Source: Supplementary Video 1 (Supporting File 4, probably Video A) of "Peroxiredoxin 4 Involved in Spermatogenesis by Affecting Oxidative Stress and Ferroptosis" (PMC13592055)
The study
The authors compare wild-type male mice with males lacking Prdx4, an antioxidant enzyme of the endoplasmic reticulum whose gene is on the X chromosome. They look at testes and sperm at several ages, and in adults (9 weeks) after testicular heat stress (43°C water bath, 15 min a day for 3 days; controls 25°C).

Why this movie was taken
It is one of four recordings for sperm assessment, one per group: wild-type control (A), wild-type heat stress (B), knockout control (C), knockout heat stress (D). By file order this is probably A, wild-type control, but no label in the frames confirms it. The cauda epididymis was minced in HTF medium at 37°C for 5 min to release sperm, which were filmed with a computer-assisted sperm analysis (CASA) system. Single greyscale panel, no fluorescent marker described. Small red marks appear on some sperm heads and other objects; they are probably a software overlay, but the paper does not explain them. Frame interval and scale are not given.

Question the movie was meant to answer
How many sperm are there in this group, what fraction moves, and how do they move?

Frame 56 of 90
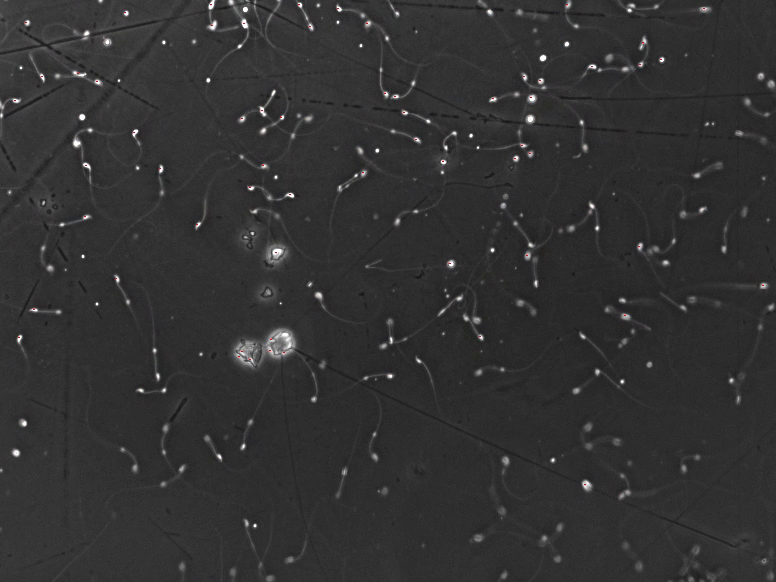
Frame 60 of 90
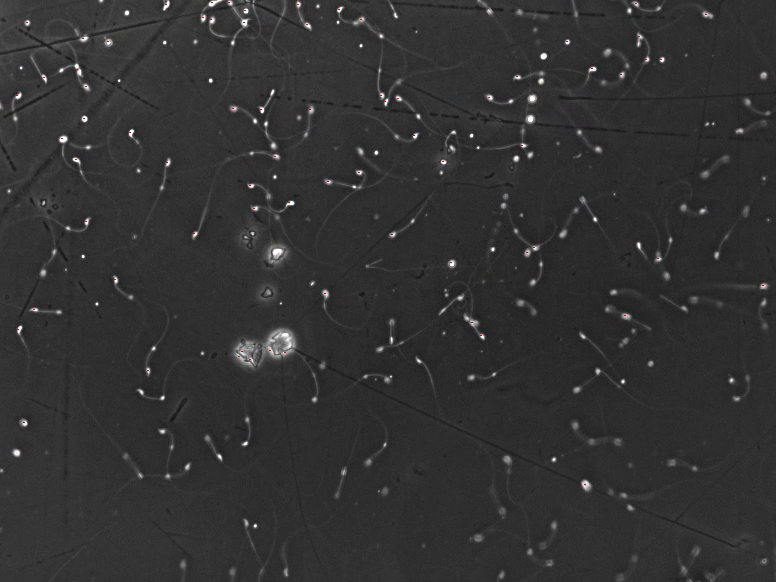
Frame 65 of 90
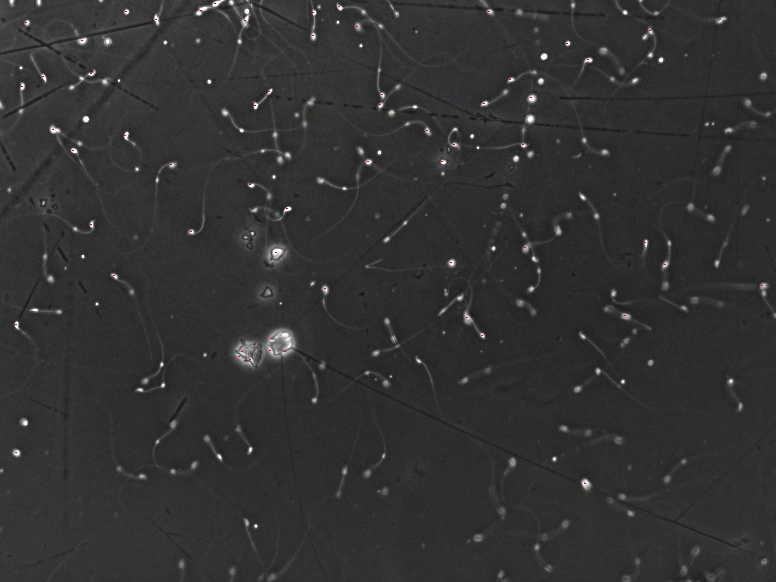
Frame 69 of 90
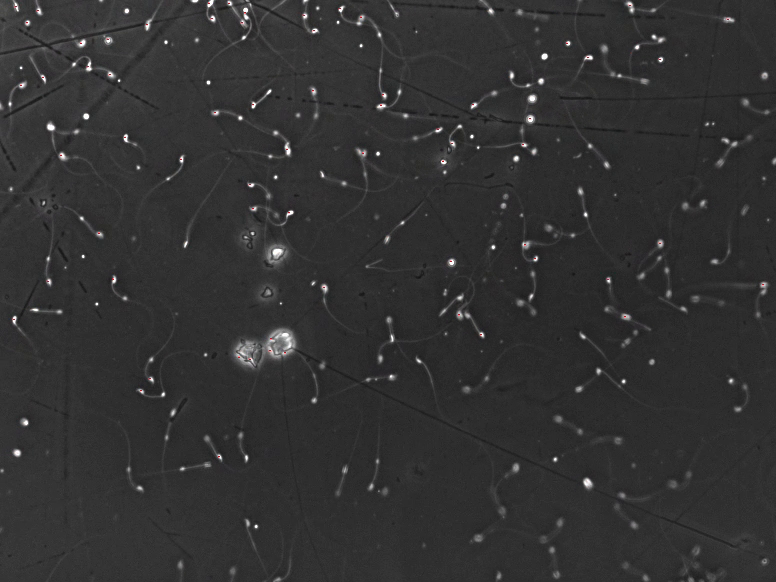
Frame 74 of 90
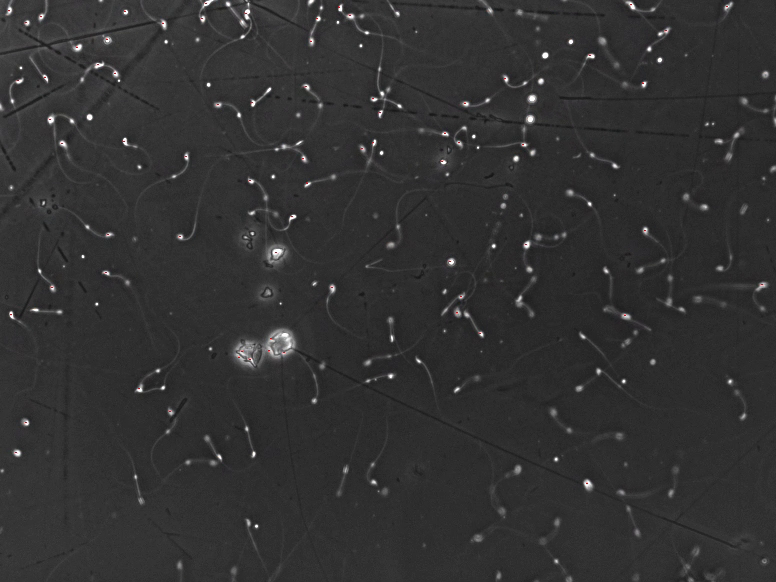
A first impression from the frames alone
A third sperm falls in behind the two-flagella body and follows its route. Frames show: the leftward member of the early crossing pair reaches the bright body around frames 54-56. From then to frame 90 its head stays roughly one to one and a half midpiece lengths behind the body, and both turn from leftward to upward travel. From frame 46 to 90 both cover similar ground, about two and a half midpieces, so two flagella do not visibly outpace one. One of the body's flagella often passes beside the follower's head. The notes treat the body and this sperm separately. Established knowledge: sperm near a surface can align and synchronise through contact or fluid forces, and some rodents form sperm trains. Inference: the follower may be guided along the leader's flagellum, or briefly stuck to it, which would be an early form of cooperative swimming. Two cells sharing a heading by chance is a real alternative in a crowded field.

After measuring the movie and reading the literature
A sperm trails a two-tailed pair, probably by chance
In one movie, one mouse sperm really does stay close behind a two-tailed body with much the same overall heading, but no shared beat was found and the gap widens again, so a chance meeting of paths fits better than cooperative swimming.

Not testable here: what happens after frame 90, and whether the tails touch. The chance tests are mixed, so the cause stays open.

What is seen: a bright body with two flagella crosses the upper left of the field, and a sperm from a crossing pair below comes up behind it. Both can be followed in every frame from 39 to 90 without a swap. From frame 54 the gap stays at 22-41 px, and over frames 46-90 both move about 68 px in nearly one direction. This is robust: in 20 windows of 36 frames their net headings differ by only 2-23 degrees. Late on, the follower passes 1-6.5 px from where the leader had been 15-20 frames before.

What is not seen: a held formation. The gap is smallest at frame 58 and widest in this span at frame 90. The leader was already curving up-left before the follower turned, and short-term headings differ by 35 degrees on average. The follower's midpiece beats about every 11.6 frames; the leader's trailing flagellum has peaks at 8.1 and 5.6, with no detectable coupling (0.27, p = 0.92). Coupling to the leader's other flagellum could not be measured. The gap varies with an SD of 4.5 px, whereas a tandem pair in s006 that looks truly attached keeps 22.7 +/- 1.2 px for 90 frames. Lasting attachment is therefore unlikely.

Is it rare? Of 21 close mobile pairs in this movie, 3 stay close and 1, this one, also aligns. Random recombination predicts 3.5% aligned, or 0.7 of 21. Keeping the real starting geometry makes it rarer: 1.9% stay as close, 0.5% stay close and retrace the trail. Those low figures speak against chance, but were computed for a case picked by eye.

No other movie shows a free follower (0 of 3; s007 had no eligible pair): the aligned hits were a joined clump and a tracker slip. The leader is probably two sperm joined at the head (inference). Its speed rises after frame 53, a single uncontrolled case.

The source paper's text uses the movies for count and motility; its Figure 2 could not be opened. Mouse sperm on similar paths, head-joined duos and transient attachments were described in PMC4354980. What remains new is one unexplained instance. Verdict: chance 72%, weak steering 17%, brief sticking 8%, cooperation 3%.

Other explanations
1. Weak steering by flow or contact with the leader's trailing flagellum (about 17%). For: overlap with that flagellum at about frames 55-59 and with the droplet-bearing midpiece at about 76-78 and 82-85; late retracing; low conditional nulls. Against: the turn begins before visible overlap; short-term headings differ by 35 deg. Contact cannot be proved in one focal plane. 2. Temporary physical attachment (about 8%). Against: separation SD is 4.5 px, versus 1.2 px in the fixed tandem of s006 and 2.3-2.9 px in its joined clump; the head slides freely past flagellum and droplet. A stick of a few frames near 55-59 is not excluded. 3. Early cooperative swimming (about 3%). For: leader net speed 1.05-1.35 px/frame before frame 53, 1.76-1.85 after, and its curvilinear speed rises from about 3.2 to 4.0. Against: no shared beat; one case with no control for spontaneous speed change. 4. Bulk drift: rejected. 5. Identity swap: rejected. The leader is probably two sperm joined at the head (inferred from an enlarged, at times double head and two flagella); one abnormal two-tailed cell is not excluded.

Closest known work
Nearest: PMC4354980 (opened), Babcock 2014, free-swimming mouse sperm in vitro. Same: two single cells 'pursuing similar trajectories' at similar speed (Fig. 5G), a duo attached at the head, transient attachments, a head-joined trio progressing faster. Differs: no single cell trailing a joined pair; that detail is all that is left, and here it is n = 1. PMC11584178 (opened): house mouse sperm in the female tract; unidirectional clustering, sometimes synchronised beating; linked sperm rare (3 cases in over 100 h) and not faster. PMC5466690 (opened): bovine sperm swim individually in standard medium, transient pairings seen rarely in viscous medium, clusters in viscoelastic medium. PMC4123693 (opened): deer-mouse sperm adhere at or near the hook; larger groups move straighter, not faster. PMC7463926 (search extract only): bovine head-to-head agglutination. PMC5908526 (search extract only): simulated suspensions.

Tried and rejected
Tests needed: identity (done, no swap); separation over time (done, not held); chance level (done, mixed); beat locking (done, none found for the trailing flagellum, a check, and head oscillation). Limits: the head-oscillation test is weak, since even the joined clump in s006 reaches only 0.68-0.71 against a 95th percentile of 0.69 for unrelated heads; the droplet-bearing flagellum was mistracked, so coupling to it is untested. Cannot be run: separation after frame 90, true contact (one focal plane), real speeds (no scale or frame rate). Net-vector probabilities of 0.0007 and 0.003 for random headings go against chance; they are post hoc and ignore starting position. Withdrawn: my first statement that the net-heading match depends only on chosen end frames (a check contradicts it). Searches for following or guidance along another sperm's flagellum found no direct match.

